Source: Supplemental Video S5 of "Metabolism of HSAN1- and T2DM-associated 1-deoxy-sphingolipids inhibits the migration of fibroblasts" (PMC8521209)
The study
The authors scratch a cell-free gap in confluent cultures of NIH-3T3 mouse fibroblasts, add sphingoid long-chain bases (canonical sphinganine or sphingosine, or their 1-deoxy forms) to the medium, and film the cells.

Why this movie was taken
It is one of a set of scratch-assay movies under different treatments. The caption gives only the number. From the text and file order this is most likely a canonical base, sphinganine or sphingosine; which one, and the dose, are unsure. Cells had 2 h of mitomycin C to stop proliferation, then a pipette-tip scratch, a rinse and medium with the treatment. Single panel, label-free phase contrast (grey), no fluorescent marker; cell sheets lie left and right of the gap. The methods state 6.4x magnification and one image every 30 min for 48 h, which fits the 96 frames. No clock or scale bar is seen in the two frames supplied.

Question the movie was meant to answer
How do the shape, internal appearance and movement of the cells bordering the gap change over time under this treatment, if at all?

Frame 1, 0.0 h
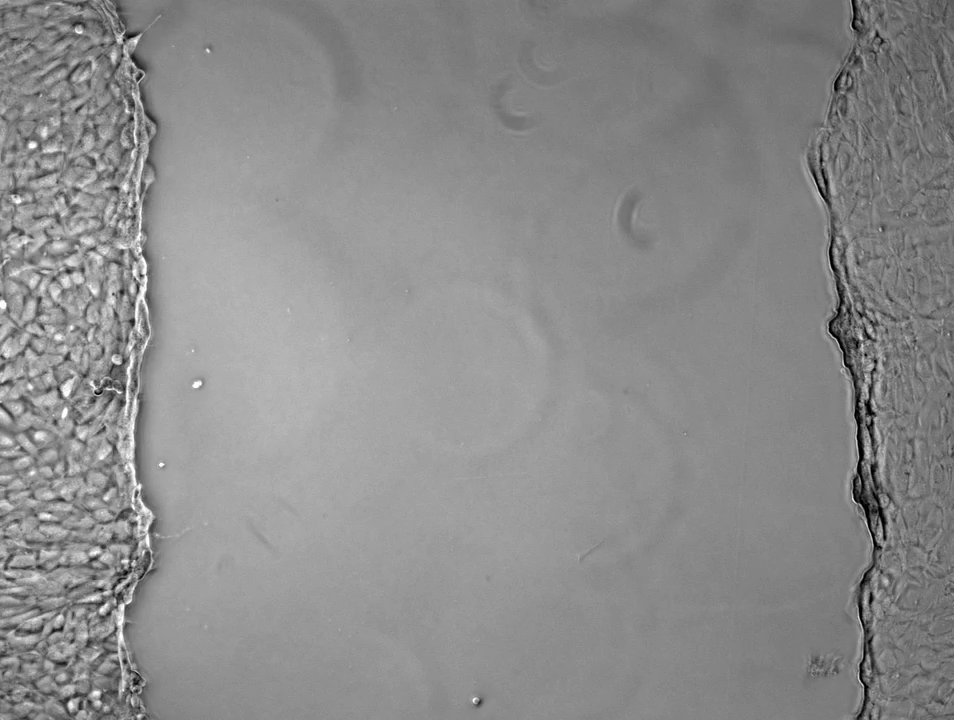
The system is two facing sheets of NIH-3T3 fibroblasts, and the scratch between them has stripped border cells of neighbours on one side. In other scratch assays, such cells polarise toward the space: Rac-driven actin assembly pushes out lamellipodia, new integrin adhesions grip the substrate, and myosin II pulls the rear forward. Fibroblasts are only loosely coupled, so they often leave the sheet individually. Mitomycin C blocks division, so any filling of the gap should mainly reflect spreading and migration. The treatment, probably sphinganine or sphingosine, tests whether a canonical base disturbs this machinery. Cells can acylate such bases to ceramides or phosphorylate and degrade them; 1-deoxy bases lack the C1 hydroxyl needed for phosphorylation.

At the start, the fibroblasts have not begun invading. Behind the border they are tightly packed, short and polygonal to spindle-shaped, with no conspicuous vacuoles at this magnification. Both margins form thick, phase-contrasty ridges, probably cells compressed, folded or recoiled by the pipette tip, and no broad lamellipodia extend from them. A few thin strands reach into the otherwise cell-free gap; they could be retraction fibres or torn matrix. The two sheets' different contrast probably reflects uneven phase illumination rather than different cell states.

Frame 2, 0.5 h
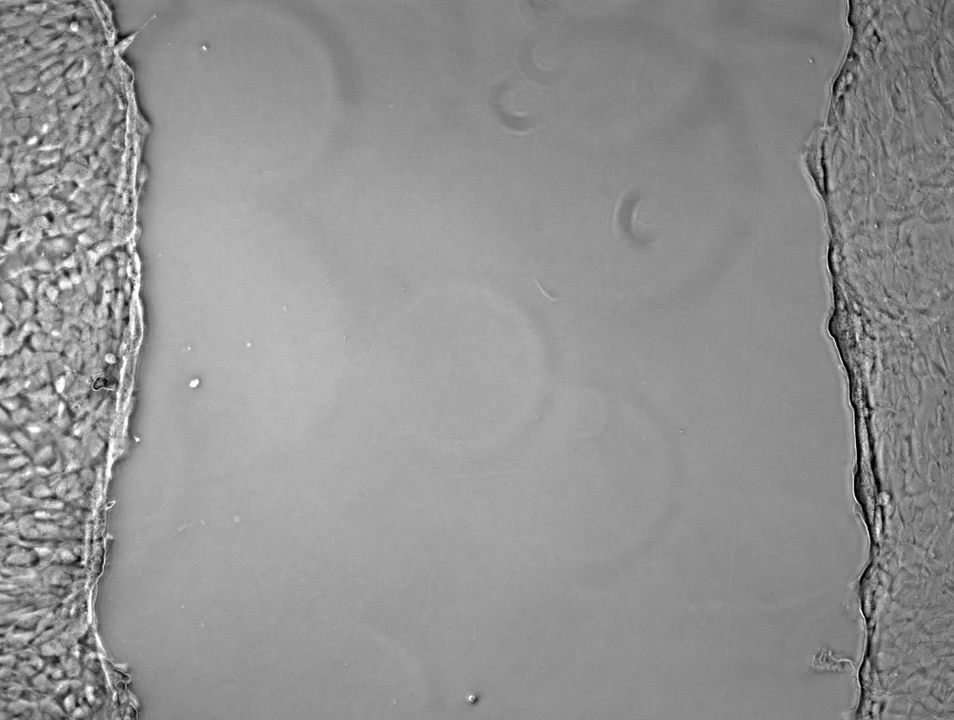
The fibroblast sheets are still settling mechanically after the scratch, and the main movement is away from the gap. Along the lower half of the left margin, the border has pulled back by up to about two cell lengths, and its bulges have straightened into a smoother, taut ridge. The facing margin has barely moved, so stage drift cannot explain this. The most likely cause is that myosin II tension, no longer balanced by neighbours across the scratch, drags weakly attached border cells and their matrix backward. A loosened flap folding over onto the sheet could look similar.

Tension also seems to act deeper in the tissue: well behind the upper left border, neighbours have begun to part along a band, leaving narrow slots between stretched cells. The thin strand that reached into the gap from the retracting stretch has largely gone, so it has probably detached or been drawn in. No border cell shows a broad lamellipodium or has left the sheet, and no conspicuous vacuoles appear. Recoil this early probably reflects scratch damage, and nothing here can be attributed to the added base.

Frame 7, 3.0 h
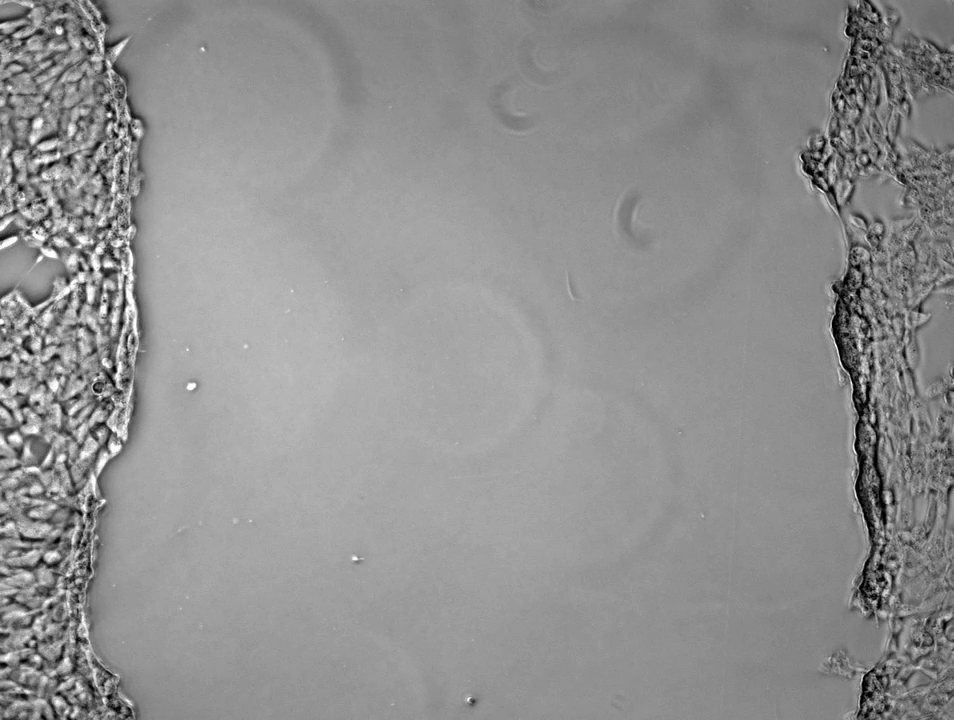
The fibroblast sheets are now failing from within: contractile pull appears to exceed adhesion, so they tear open well behind the scratch rather than migrate into it. In the left sheet, the band where neighbours were parting opens to bare substrate by 1 h and is a wide hole by 1.5 h. Stretched cells line it and a taut strand crosses it, as expected of a layer under myosin II tension; its growth then slows. The right sheet tears at the same time rather than later: a hole deep in the sheet is open by 1 h, a stretch of its lower margin thins to a strand by 1 h and pulls apart by 1.5 h, and another hole opens just behind the upper margin by 2 h. The tissue between draws into bands of thicker, knobbly and more granular cells, probably retracting and rounding, though focus may add some contrast.

Because interior cells change too, scratch recoil alone no longer explains this. Sphingosine and sphinganine can be toxic to cells at high dose, so treatment injury is plausible, but peeling of an overcrowded, mitomycin-treated layer remains possible without a control. Neither border shows lamellipodia or cells advancing into the gap.

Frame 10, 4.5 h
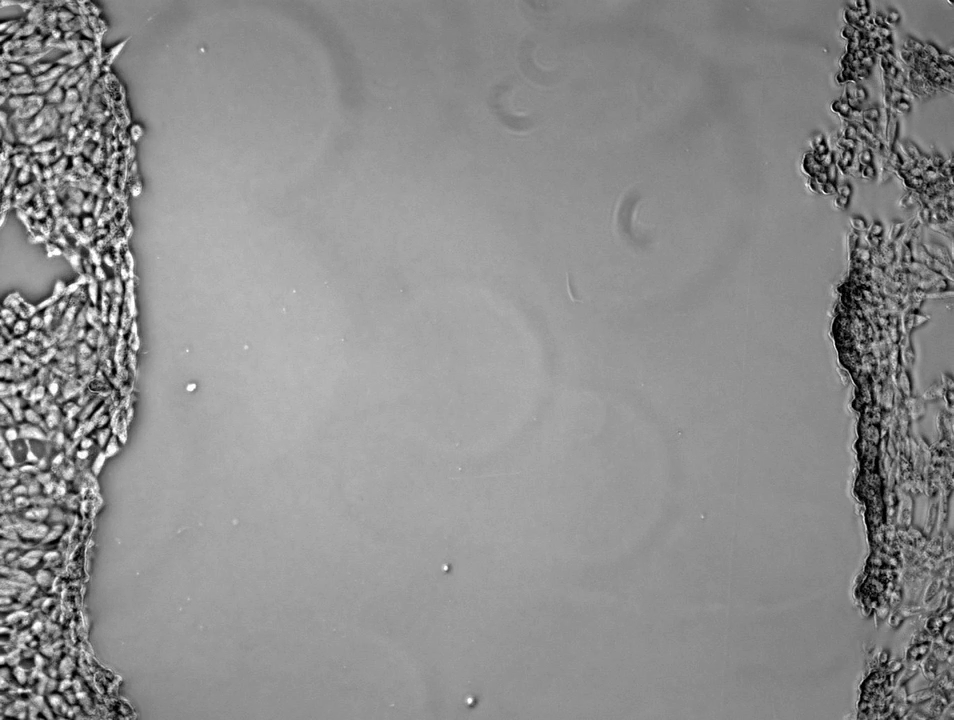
The fibroblasts have moved from sheet-level tearing to individual collapse: they lose spread shape and round up in both sheets. In the right sheet, the last taut strand bridging the upper hole to the gap snaps by 3.5 h, so the hole opens into the gap. The freed border cells draw into a grape-like cluster, and the upper sheet becomes clumps of beaded cells. In the left sheet, the strand across the hole also disappears by 3.5 h, and cells throughout become shorter and more sharply separated.

Most of this happens by 4.0 h, with little further change by 4.5 h, when the gap is about 3% larger than at the start. Snapping under load fits residual myosin II tension, while rounding far from any torn edge suggests that adhesions and spread cytoskeleton are weakening cell by cell. Toxicity of the base and contraction of an overcrowded, poorly attached layer could each do this, and nothing here separates them. In four of the study's five companion films, whose treatments are not labelled, the sheets stay whole over the same hours, and one tears similarly, so scratching alone does not make this collapse inevitable. No lamellipodia appear, and the left border barely moves, so migration has not begun.

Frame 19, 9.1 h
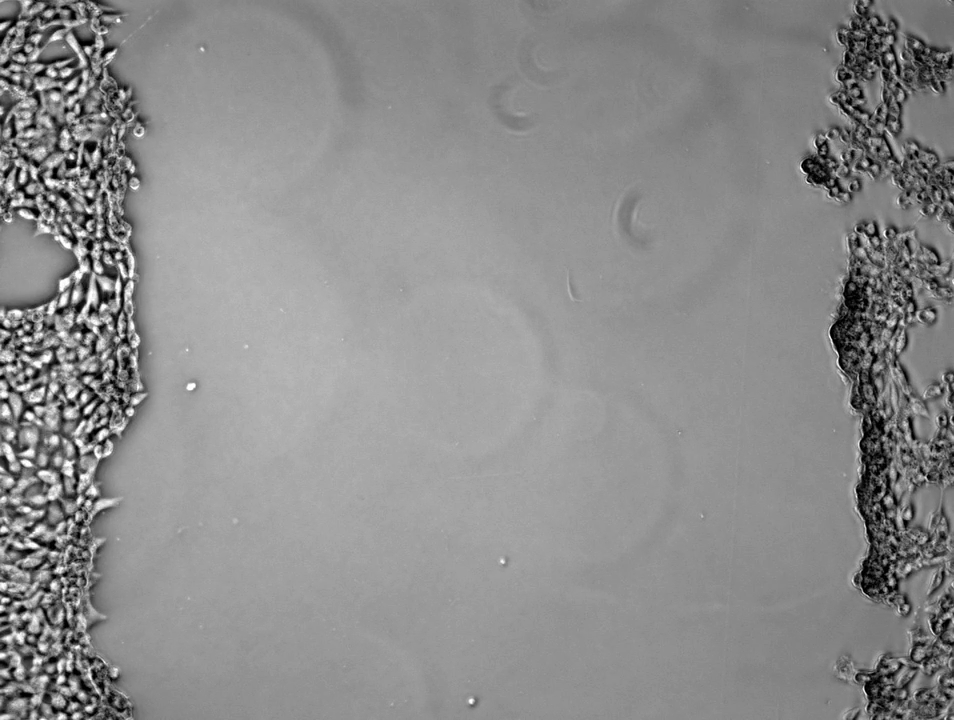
The fibroblasts split into two behaviours: the left sheet shows the first signs of active protrusion, while the right sheet keeps contracting and fragmenting. On the left border, one pointed process appears by about 6 h and persists. Several more emerge along the lower margin, clearest from 8 h. Such narrow points probably reflect local actin-driven extension gripping the substrate, but no broad lamellipodia form and the border does not advance. Behind it, the large hole keeps widening, by roughly half since 4.5 h, and gains a smoother, arched rim, consistent with continued contraction and tension evening out along its edge, while a small opening below it largely fills. Cells above the hole separate further.

In the right sheet, strands thin or vanish and cells gather into beaded clumps. The lower patch separates further from the thick ridge. The grape-like cluster at the upper border stays roughly where that border was, and it increasingly stands out because the tissue behind it thins and draws away, so it is a stranded remnant rather than cells migrating into the gap.

Many left-sheet cells remain attached and active, so the damage is uneven, as expected if attachment strength differs from place to place; toxicity affecting some cells more than others is also possible.

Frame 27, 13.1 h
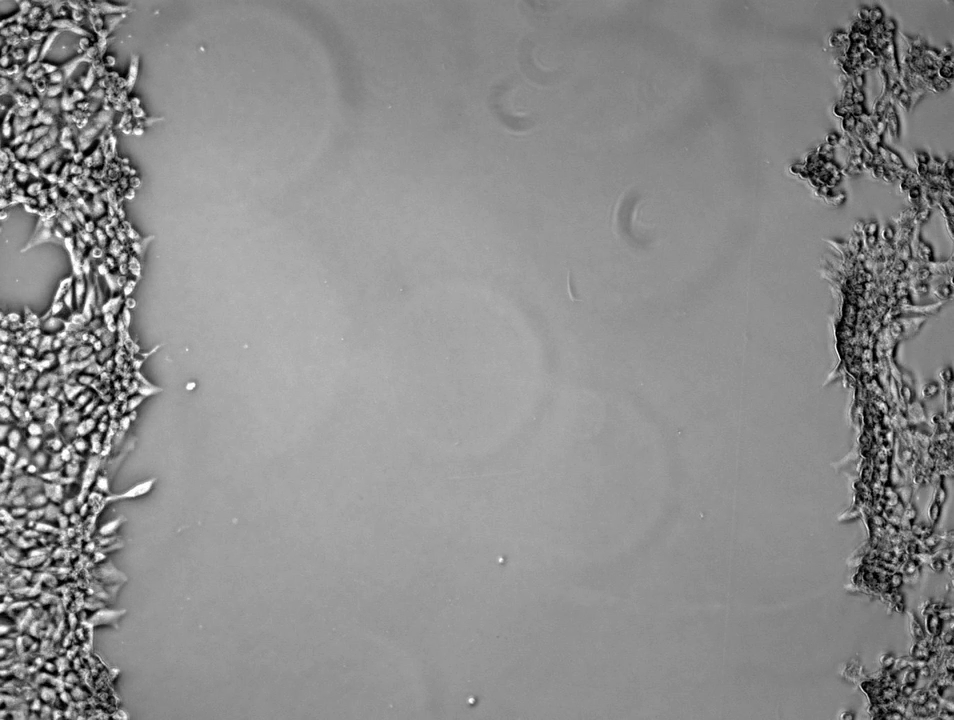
The fibroblasts are switching from recoil to active migration on both sides of the gap, though only cell by cell. On the lower left border, the process seen at 9.1 h becomes a spindle-shaped cell: by 10.6 h it is long and thin, and by 13.1 h its body lies in the gap, tethered by a narrow tail. This fits actin-driven extension and front adhesion, with myosin II pulling the body forward while rear adhesions release slowly. Neighbours add points and a few faint, thin lamellae. The left hole stops widening at about 9–10 h and starts to shrink as another cell reaches into it from about 10.6 h.

The right sheet also revives, almost in step. A cell on its interior hole lengthens from about 9.6 h and spans far into it by 10.6 h, and the first spikes project from the ridge into the gap by 10.1–10.6 h, multiplying by 13.1 h. The ridge looks less dense, probably because piled cells are spreading, though focus could contribute.

Many cells of the torn right sheet therefore keep the ability to protrude, making early damage look at least partly recoverable. Neither border has advanced as a front.

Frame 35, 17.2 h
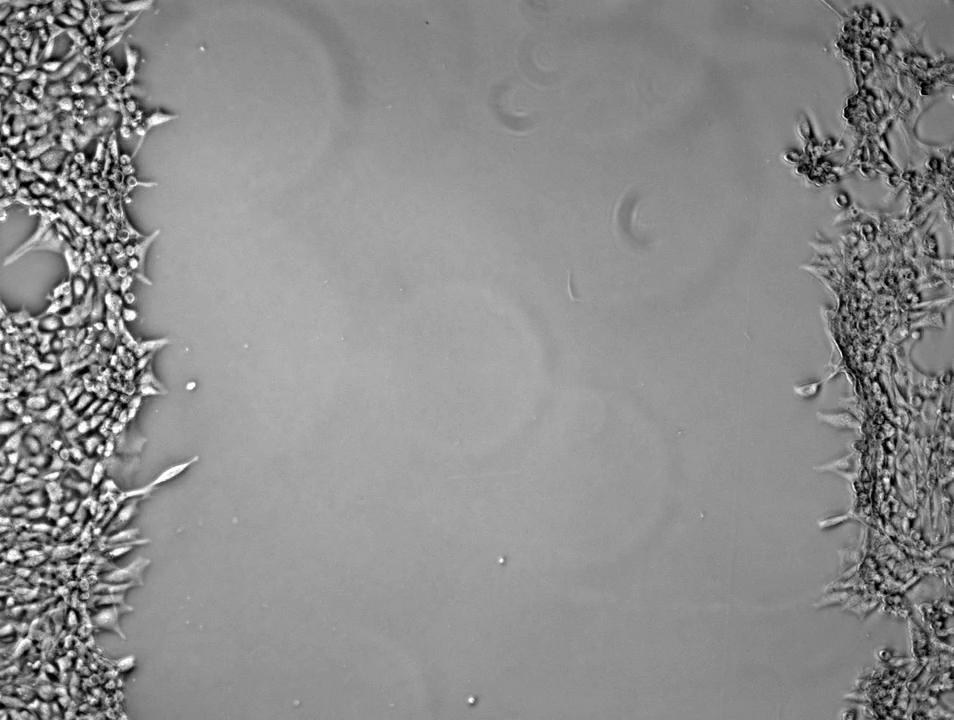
The fibroblasts now migrate and respread more vigorously, still as individuals rather than as a front; their spreading brings the gap back to its starting area, undoing the early recoil. The lead cell on the lower left border moves farther into the gap, its tail thinning until at 14.7–15.2 h the compact body looks almost detached. Rear adhesions are probably giving way, although a thread too fine to resolve may remain. A process from the border then reaches toward it, and by 16.7 h the two appear joined as a thin chain, either by follower contact or by the same tail thickening again. Elsewhere on this border, points lengthen with concave edges between them, as expected when contractile edges hang between adhesions. The cell in the left hole stretches well across it.

In the right sheet, the ridge loosens, spikes multiply along it, and one becomes a rounded cell on a stalk. Elongated cells fill much of the lower interior, shrinking a hole. Piled cells are probably respreading, strengthening the case for recovery. Recovery is patchy: the upper clumps stay beaded, and the stranded border cluster is still mostly rounded, with one cell beginning to elongate from it by 17.2 h. Most of the gap remains empty.

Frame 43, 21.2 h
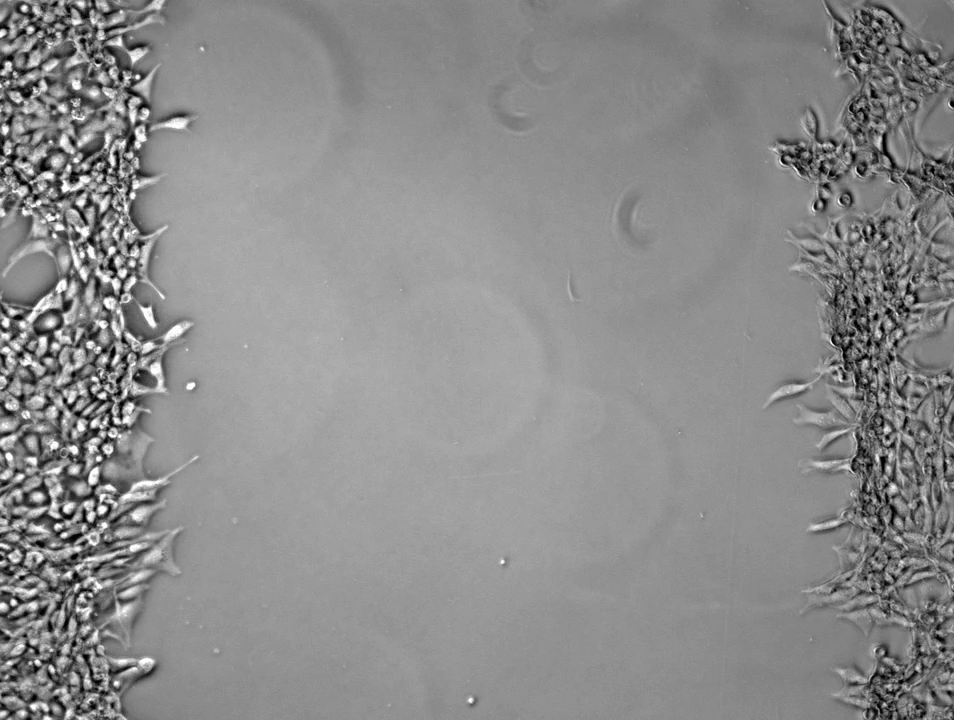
The fibroblasts now build a fringe of polarised spindle cells along both borders, though most extend and pull back rather than travel far. On the left, a small rounded cell separates from the border by about 18.2 h and respreads into an angular, elongated shape, so rounding there was reversible and not death. Lower down, neighbours lengthen in parallel, and one spreads a broader lamella with concave edges, suggesting stronger front adhesion under contractile load.

The former lead cell gains no ground: its body draws back toward the border while a thin process stays out. A cell pulled back this way must still be held at its rear, either by its old tail or by the cell that joined it, so myosin II contraction shortens it toward the stronger anchor.

On the right, the rounded cell on a stalk stretches into a long spindle reaching farther into the gap, and adjacent spikes thicken into cell bodies. The stranded cluster and the upper clumps loosen and send out processes, so cells that had stayed rounded since the tearing are respreading too. Recovery is therefore spreading, but without an untreated control I cannot say whether the base slows it.

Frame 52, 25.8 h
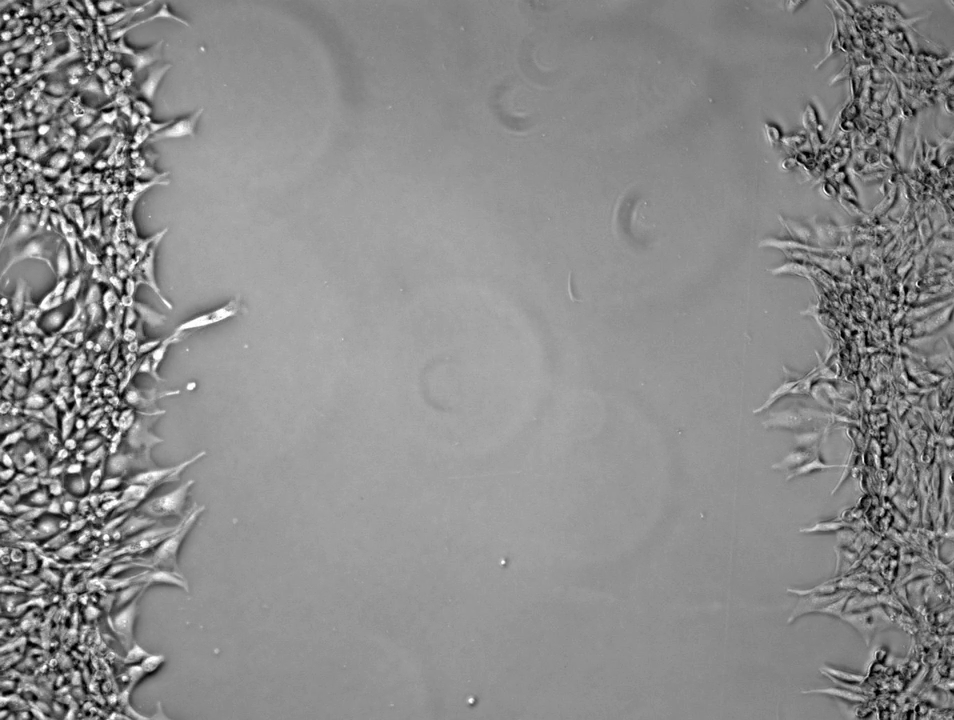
The fibroblasts continue to recover their spread, polarised state, and they fill the tears inside the sheets more readily than the scratch. In the right sheet, elongated cells now occupy much of the upper and lower holes, while the stranded cluster opens into separate spindles and sends cells toward the ridge below. The left hole shrinks to less than half its size at 21.2 h as cells spread around its rim. Short distances and cells entering from several sides probably explain this faster closure.

On the left border, the small respread cell hangs from the sheet by a fine thread until it meets its neighbouring spindle by about 23 h. Its rear then comes free, and both bodies stay distinguishable until 24.8 h as it aligns along the spindle. From 25.3 h they overlap and look like one elongated cell, which pushes steadily outward on a thin tail by 25.8 h, as expected when front adhesions hold while rear adhesions release slowly. Lower neighbours widen into lamellae with concave, tension-bearing edges, and right-border cells lengthen and flatten similarly.

Both fringes gain ground, but about nine-tenths of the original gap is still empty. No conspicuous vacuoles appear, and sustained motility argues against lasting, widespread toxicity.

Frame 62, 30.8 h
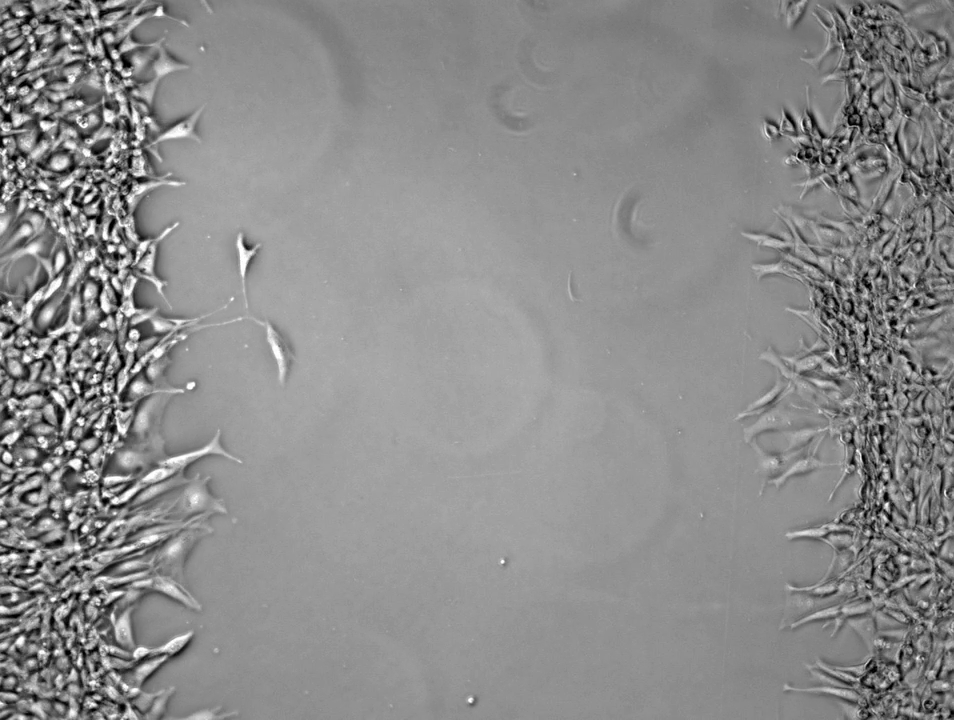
Two fibroblasts now lead the left border, and they steer apart rather than straight across the gap. The overlapping pair reappears as two bodies by 26.3–26.8 h, sharing a broad front, and by 27.3 h each trails its own thin tail. No cell rounds first, so this is separation of the respread cell and its neighbour, not division. From about 27.8 h they turn in nearly opposite directions along the gap. This resembles contact inhibition of locomotion, in which a cell stops moving toward the one it touches and repolarises away; it is described in embryonic fibroblasts [PMC4761371]. By 30.8 h the upper cell has a forked front, and its original tail has parted, leaving a beaded stub on the border strand. Its rear now joins the lower cell's tail instead, so neither cell is free of the border.

Lower on this border, a spindle lengthens and forks at its tip while neighbours spread lamellae. Right-border spindles advance modestly, but the stranded cluster hardly moves. Interior cells elongate and the left hole narrows further, so recovery continues, although most of the gap remains empty.

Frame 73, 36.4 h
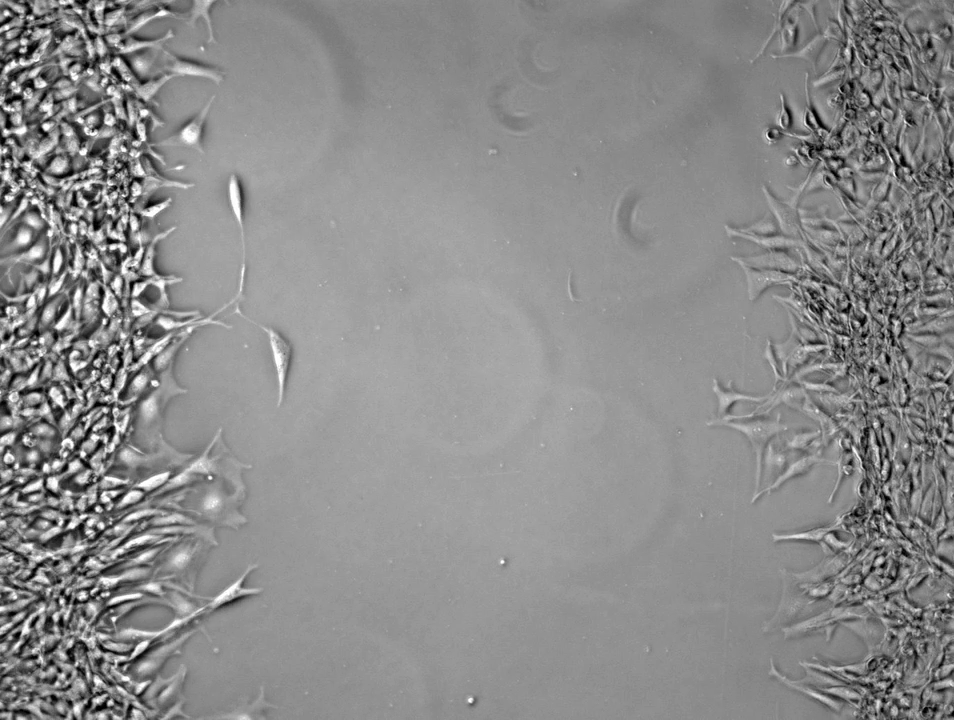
The fibroblasts shift toward broader, better-anchored fronts, and contact between neighbours redirects individual cells. On the lower left border, two converging spindles touch at about 32.8 h, closing a loop around bare substrate. The lower one then pushes past the contact into the gap, its tip forking by 36.4 h, while its partner stays behind. This fits renewed Rac-driven protrusion on the free side, although sliding along the neighbour is equally possible. Just above, the forked spindle swaps its narrow tip for a wide lamella that overlaps flat neighbours, its concave edges suggesting tension between adhesions.

The upper lead cell broadens, then repolarises into a narrow spindle and moves along the gap. Its rear meets the beaded border stub again by 32.8 h, so its lengthening tail is once more held by the border strand as well as by the neighbour's tail. The lower leader stalls after about 33 h, perhaps held by its tether.

Right-border cells also spread and advance modestly, but the stranded cluster keeps its rounded cells. Motility persists, yet about four-fifths of the original gap stays empty.

